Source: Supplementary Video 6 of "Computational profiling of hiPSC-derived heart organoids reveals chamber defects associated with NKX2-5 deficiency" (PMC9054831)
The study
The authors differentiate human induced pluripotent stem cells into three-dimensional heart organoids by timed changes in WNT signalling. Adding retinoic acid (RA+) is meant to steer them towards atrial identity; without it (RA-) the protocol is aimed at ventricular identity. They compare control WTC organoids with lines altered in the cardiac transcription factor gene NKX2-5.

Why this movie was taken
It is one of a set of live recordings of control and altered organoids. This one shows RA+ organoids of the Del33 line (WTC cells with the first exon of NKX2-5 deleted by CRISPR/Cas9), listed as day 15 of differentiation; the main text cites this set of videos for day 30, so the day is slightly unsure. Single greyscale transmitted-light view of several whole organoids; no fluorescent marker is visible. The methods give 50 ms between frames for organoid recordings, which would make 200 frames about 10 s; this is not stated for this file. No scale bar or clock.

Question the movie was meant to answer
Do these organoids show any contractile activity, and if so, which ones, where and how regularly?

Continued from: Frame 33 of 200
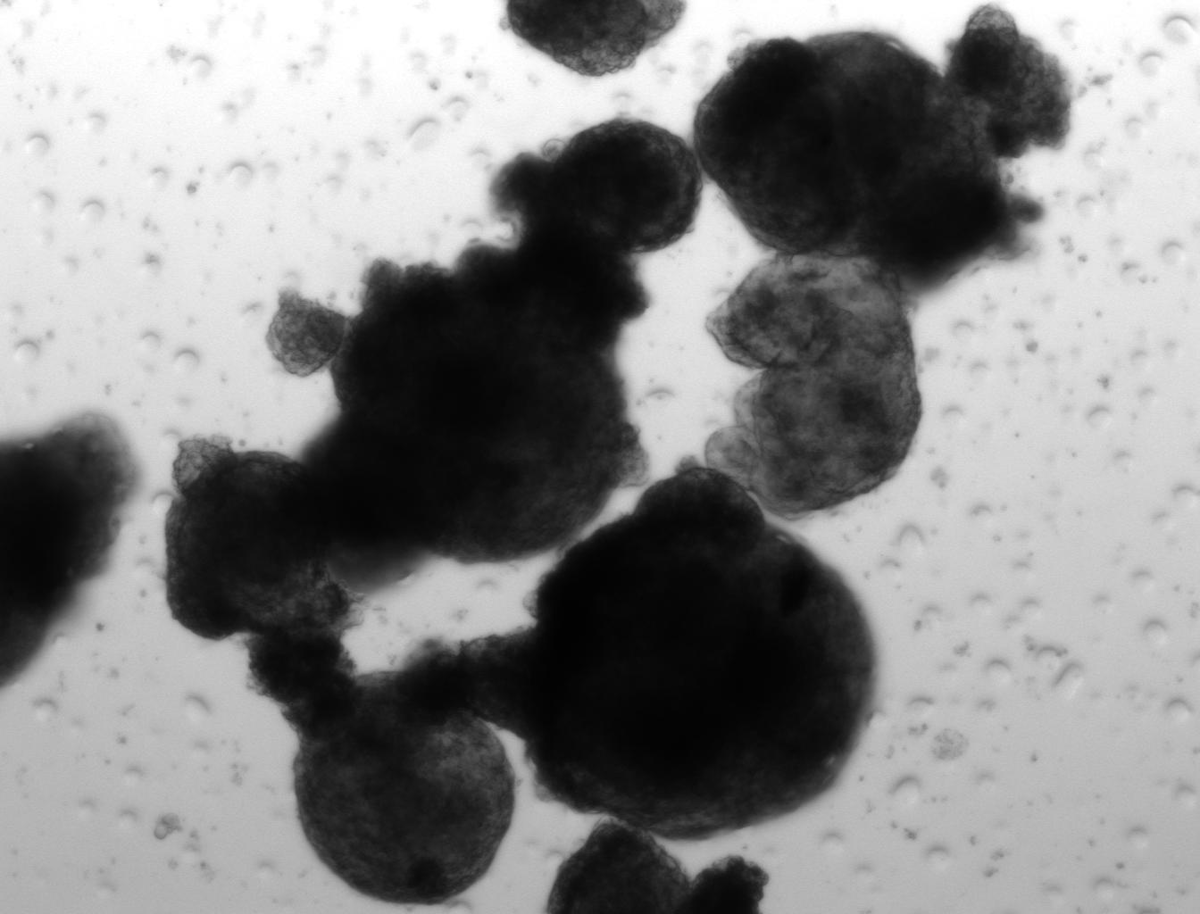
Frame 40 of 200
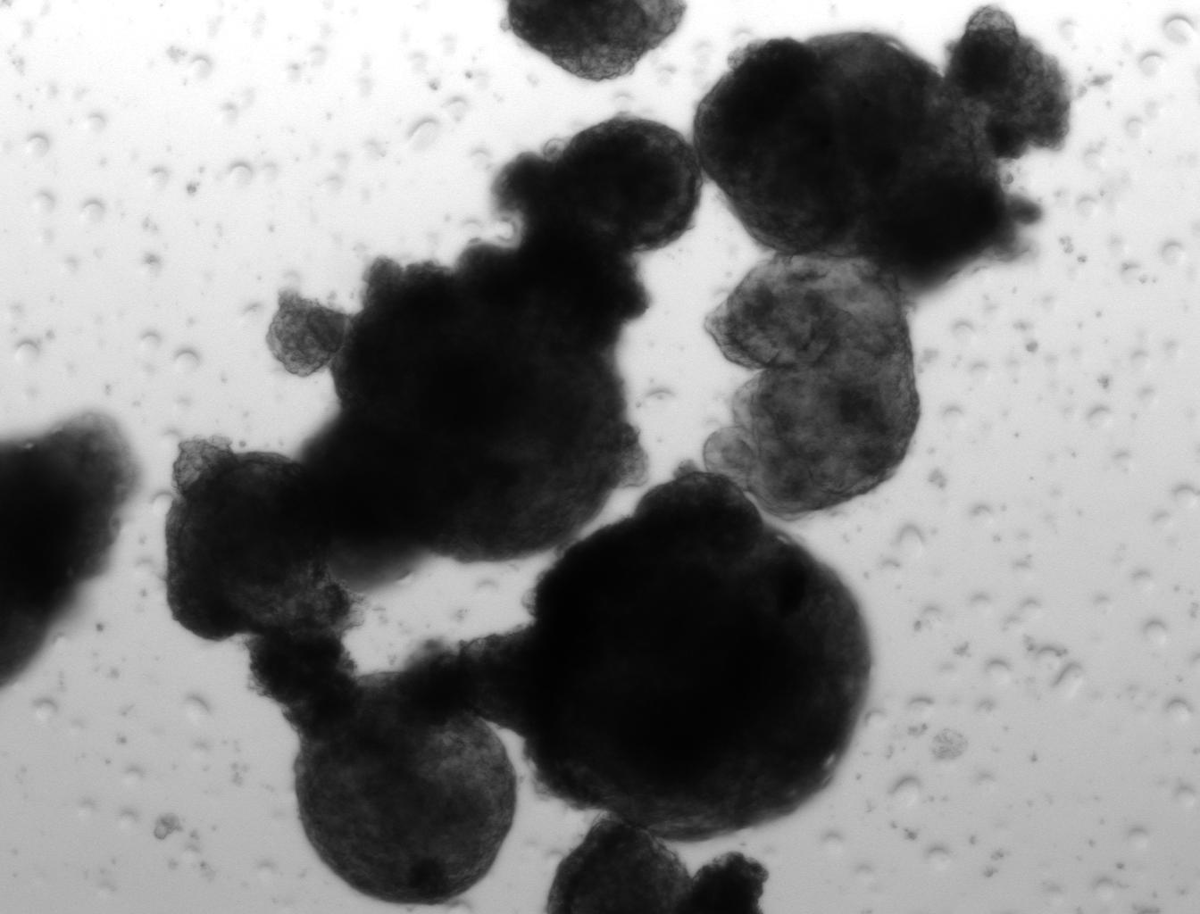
The largest round organoid now makes its return stroke, completing a beat. Its upper crest sinks back and its outer edge moves inward over about 350 ms, at the methods' interval, while the round organoid on the neck shifts back toward it. The outward bulge took only a step or two and this return is several times slower. That asymmetry suggests the bulge was the active stroke, with muscle shortening along another axis, and that this is relaxation, as calcium is cleared and stretched tissue recoils. The translucent organoid, lifted by the crest, settles with it.

The organoid at the upper margin drifts the last of the way into the field and stops. This is the slow end of its own return after the jerk outward, so its advance into the field is relaxation rather than a new pull.

The dense organoid above the translucent one, the left-margin organoid and the fused mass's end lobe are quiet, the last now more than 1.5 s after its first pull. The organoids therefore contract at different moments, with no sign of a beat shared by all.

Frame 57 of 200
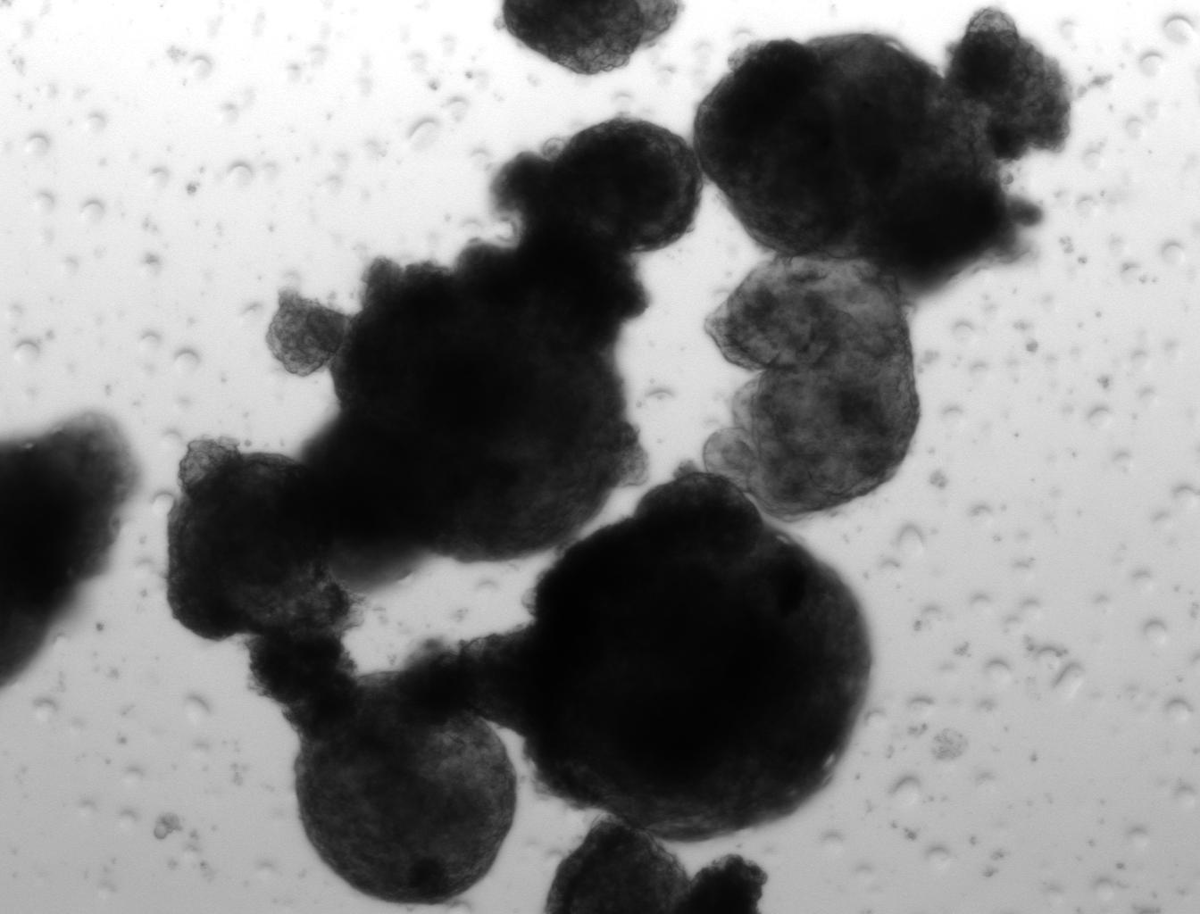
The end lobe of the fused mass contracts again, about 2.1 s after its first beat at the methods' interval. Its crest is pulled inward within two steps around frame 47, stays drawn in for about half a second and is just starting to release. Its joined tissue takes part this time: the flank bud and the lower edge of the main fused mass move in the same steps, as they did in the opening beat. They also beat between these two, when the lobe stayed still, so the lobe seems to answer alternate beats of its neighbour. Impulses failing to cross every other time would give this; so would two linked or merely similar pacemakers.

Separate organoids also beat. The left-margin organoid twitches near frame 46, about 1.15 s after its last twitch, and the dense organoid above the translucent one spreads for a third time near frame 47, again about 1.1 s after the previous one. The upper-margin organoid jerks out of the field near frame 54, 1.5 s after its last pull, so this is its own contraction. The upper lobe of the fused mass dips just after that. The largest round organoid rests, and the translucent one keeps its outline.

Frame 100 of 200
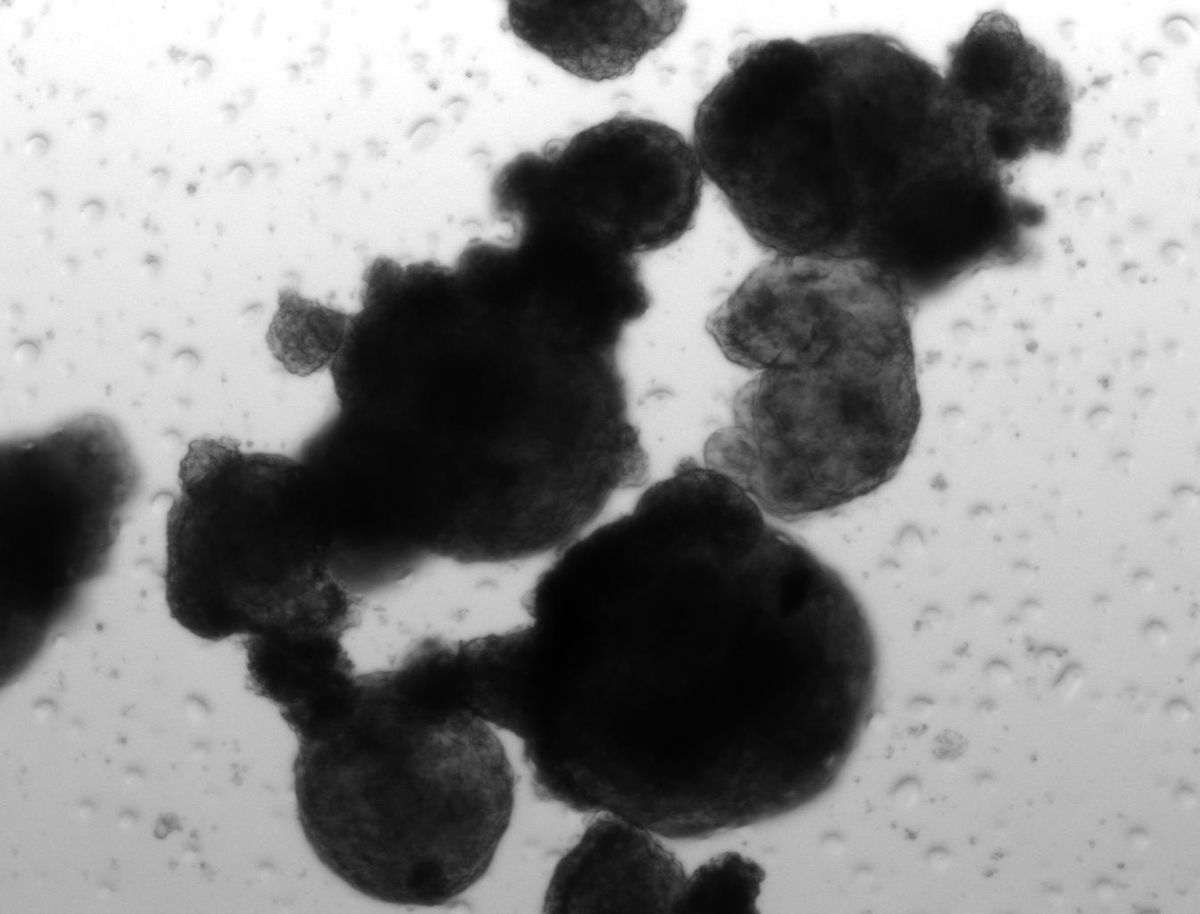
The organoids keep beating, each at its own steady rate. Over roughly 2 s at the methods' interval the largest round organoid contracts twice, near frames 66 and 100, repeating its beat every 1.7 s; it is bulging now, and the round organoid on the neck is again pushed the other way. The dense organoid above the translucent one twitches near frames 73 and 95, the left-margin organoid near 69 and 92, and the upper-margin organoid once, near 84, having since relaxed back into the field. Different periods in pieces that touch or lie close together point to separate pacemakers, and rule out one rocking current as the cause.

The main fused mass beats near frames 69 and 90, with its flank bud swinging out each time. Its end lobe is silent at the first and contracts close to the second, so it again answers only every other beat. Its crest is still largely drawn in, on the plateau of that contraction. The upper lobe of the same mass dips near frame 78, in time with neither, so fused tissue is not beating as one unit.

The translucent organoid is shifted by its neighbours' beats but keeps its architecture.

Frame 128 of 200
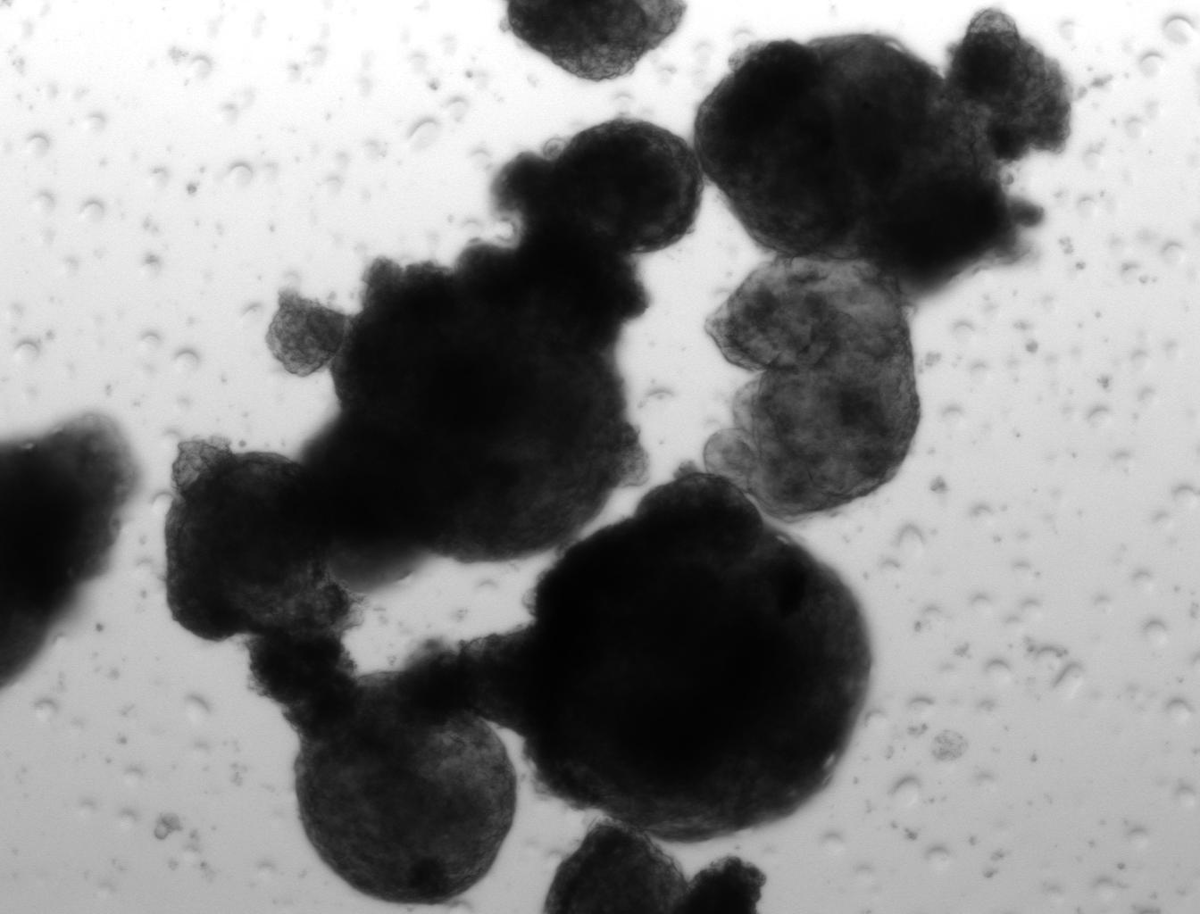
The tissue continues with independent beats, and the largest round organoid is at rest between them. Its outer edge and crest came back within about 0.4 s at the methods' interval, the round organoid on the neck returned with it, and neither has contracted again in the second since.

The end lobe's crest was released outward in the first few steps, ending its half-second contraction, and has stayed flared. The main mass it is fused to beat again near frame 111, with the flank bud swinging out as usual, but the lobe did not shorten. This repeated omission strengthens the case for a link that passes only alternate beats, although a slower independent pacemaker in the lobe remains possible.

The upper-margin organoid jerked out of the field near frame 114 and has recovered. The left-margin organoid twitched near the same time, the dense organoid above the translucent one near 121, and the fused mass's upper lobe near 103 and 127, so that lobe is in mid-beat now. The translucent organoid shifts slightly but keeps its wall, cleft and bleb unchanged, so it is probably being pushed rather than contracting.

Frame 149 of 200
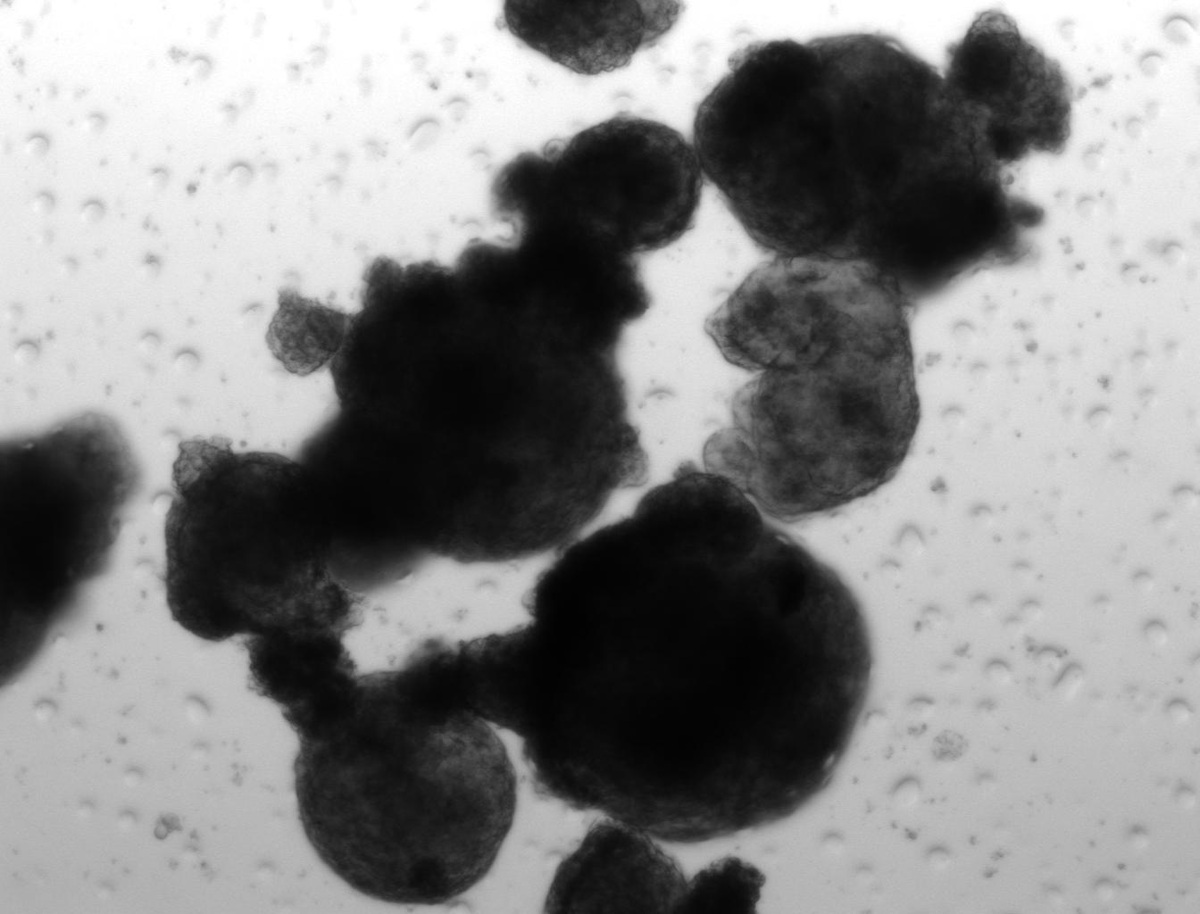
Every rhythm passes through another beat in this second of recording. Near frame 134 the largest round organoid, the main fused mass and its end lobe all contract within about one step of each other, about 50 ms at the methods' interval. This looks like one shared beat, but the largest organoid's previous beat fell well away from theirs, so here their different rhythms have probably just come into line. The end lobe joins in after missing the previous beat of the main mass, in keeping with its answering every other one. Its crest stayed drawn in for half a second and has flared out again; the largest organoid has also recovered.

The left-margin organoid twitched near frame 138 and the dense organoid above the translucent one near 143. The upper-margin organoid jerked out of the field near frame 144, 1.5 s after its last beat, and is now sliding back: its fast pull and slower return mark contraction and relaxation of its own muscle rather than towing.

The translucent wall, cleft and bleb keep their shape, and the organoid shifts only when its neighbours do.

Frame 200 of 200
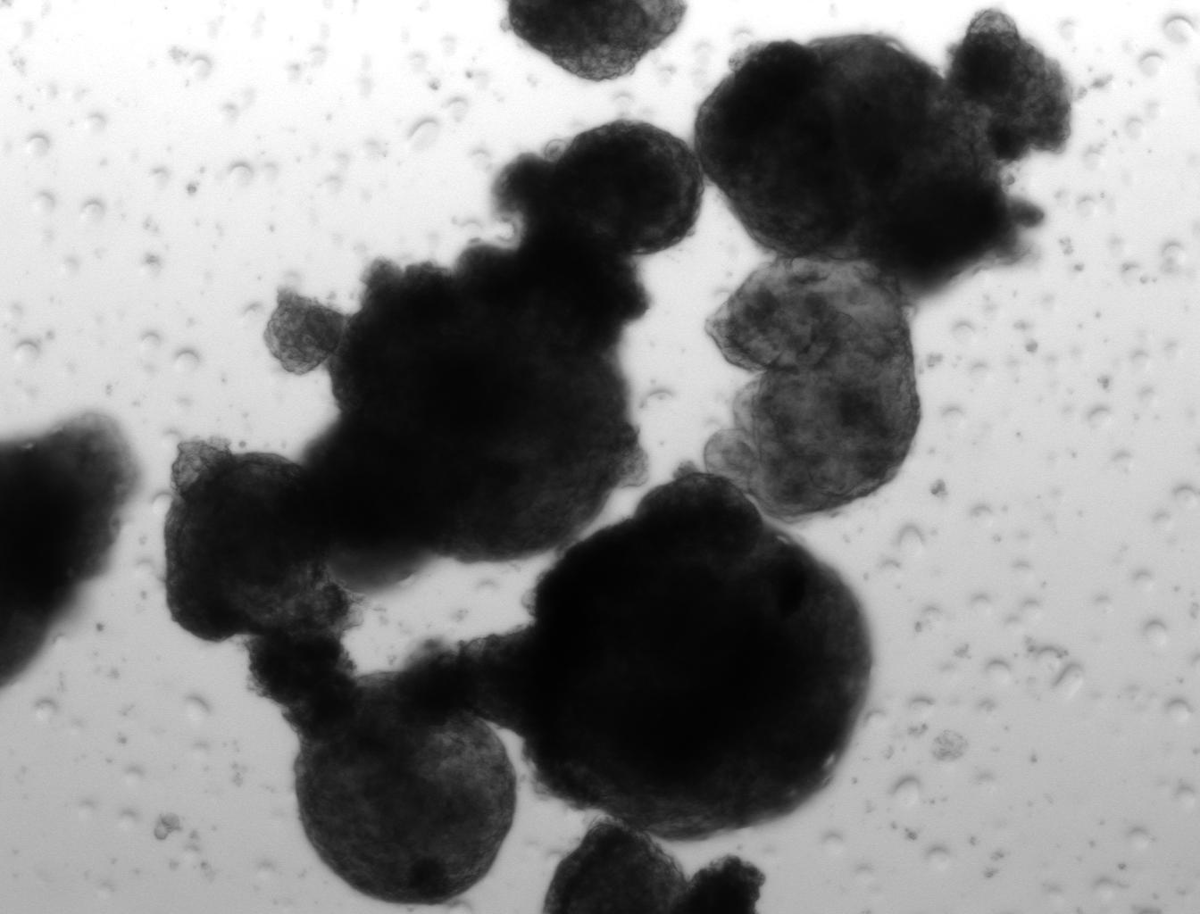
The organoids are still beating at the rates they have kept throughout, and at this instant two parts of the fused mass have just contracted: the flank bud has swung outward with the main mass, and the rounded upper lobe has dipped. Over the last 2.5 s, at the methods' interval, the dense organoid above the translucent one twitched near frames 168 and 191, the left-margin organoid near 161 and 184, the largest round organoid near 167 and the upper-margin organoid near 174, the last having since relaxed back into the field. The end lobe contracted near frame 176 but not with the main mass's beats near 155 and 198, so it kept to alternate beats to the end.

One movement was not muscle. Near frame 173 almost every organoid lurched the same way for a step or two, probably a brief disturbance of dish or medium.

The translucent wall keeps its shape and no lasting change followed any beat. The recording therefore shows regular, local contraction in most organoids without a beat shared by all. Whether losing NKX2-5's first exon alters rate or coupling requires control organoids; calcium imaging could show whether impulses reach the silent lobe.

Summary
Most of these organoids beat, each steadily and at its own rate. In cardiac muscle, spontaneous depolarisation lets calcium in, sarcomeres shorten, and the tissue recoils as calcium is cleared; here, fast strokes of one to three frames are followed by slower returns. At the methods' interval, beats recur every 1.15 s in the left-margin organoid, about 1.2 s in the dense organoid above the translucent one, 1.5 s in the upper-margin organoid and 1.7 s in the largest round one: roughly 52, 51, 40 and 35 per minute. Within the fused mass, the main body with its flank bud beats every 1.1 s, the upper lobe every 1.2 s and the end lobe only every 2.1 to 2.2 s. Debris barely moves and nothing is remodelled.

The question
Answered for most organoids: contractile activity is present and regular. The dense organoid twitches nine times, near frames 3, 25, 47, 73, 95, 121, 143, 168 and 191; the upper-margin organoid six times (24, 54, 84, 114, 144, 174); the left-margin organoid eight times (23 to 184, every 23 frames); the largest organoid five times (32, 66, 100, 134, 167); and the end lobe five times (4, 47, 92, 134, 176). Most vary by only a frame or so, although the dense organoid's intervals are less even, about 22 to 26 frames. The translucent organoid shows no clear beat of its own: its shifts follow the beats of the dense and largest organoids. The round organoid on the neck is mostly pushed by its partner. The lower-margin organoid moves irregularly against the largest one and cannot be judged. Shared shifts near frames 15 to 18 and 173 are probably disturbances of the medium. The effect of the NKX2-5 deletion cannot be judged without matched controls.

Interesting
The end lobe contracts with every second beat of the main mass it is fused to. The main mass beats near frames 4, 26, 47, 69, 90, 111, 133, 155, 176 and 198; the lobe joins only the first, third, fifth, seventh and ninth, always within about 100 ms but not always in the same order. Impulses failing at the junction every other time would explain this, as would a slower pacemaker weakly entrained or matching by chance. In human stem-cell-derived heart muscle lacking NKX2-5, sheets contract less synchronously and the gap-junction protein GJA1 is reduced [PMC5893543], so poor coupling is plausible. Confidence is high for the pattern and low for cause; calcium imaging across the junction and pacing the main mass would test it.

Contraction lasts longer in the end lobe: its crest stays drawn in for about half a second, against a quarter in the dense organoid. NKX2-5-null human heart cells have prolonged action potentials [PMC5893543], but that alone would not explain why one lobe differs. Geometry could also hold the crest in. Voltage and calcium recordings would distinguish these.

The translucent organoid seems passive between beating neighbours. Its thin tissue may hold little working muscle, or be quiescent. Confidence is good for passivity and low for cause; isolating and pacing it, then staining for cardiac troponin T, would tell.

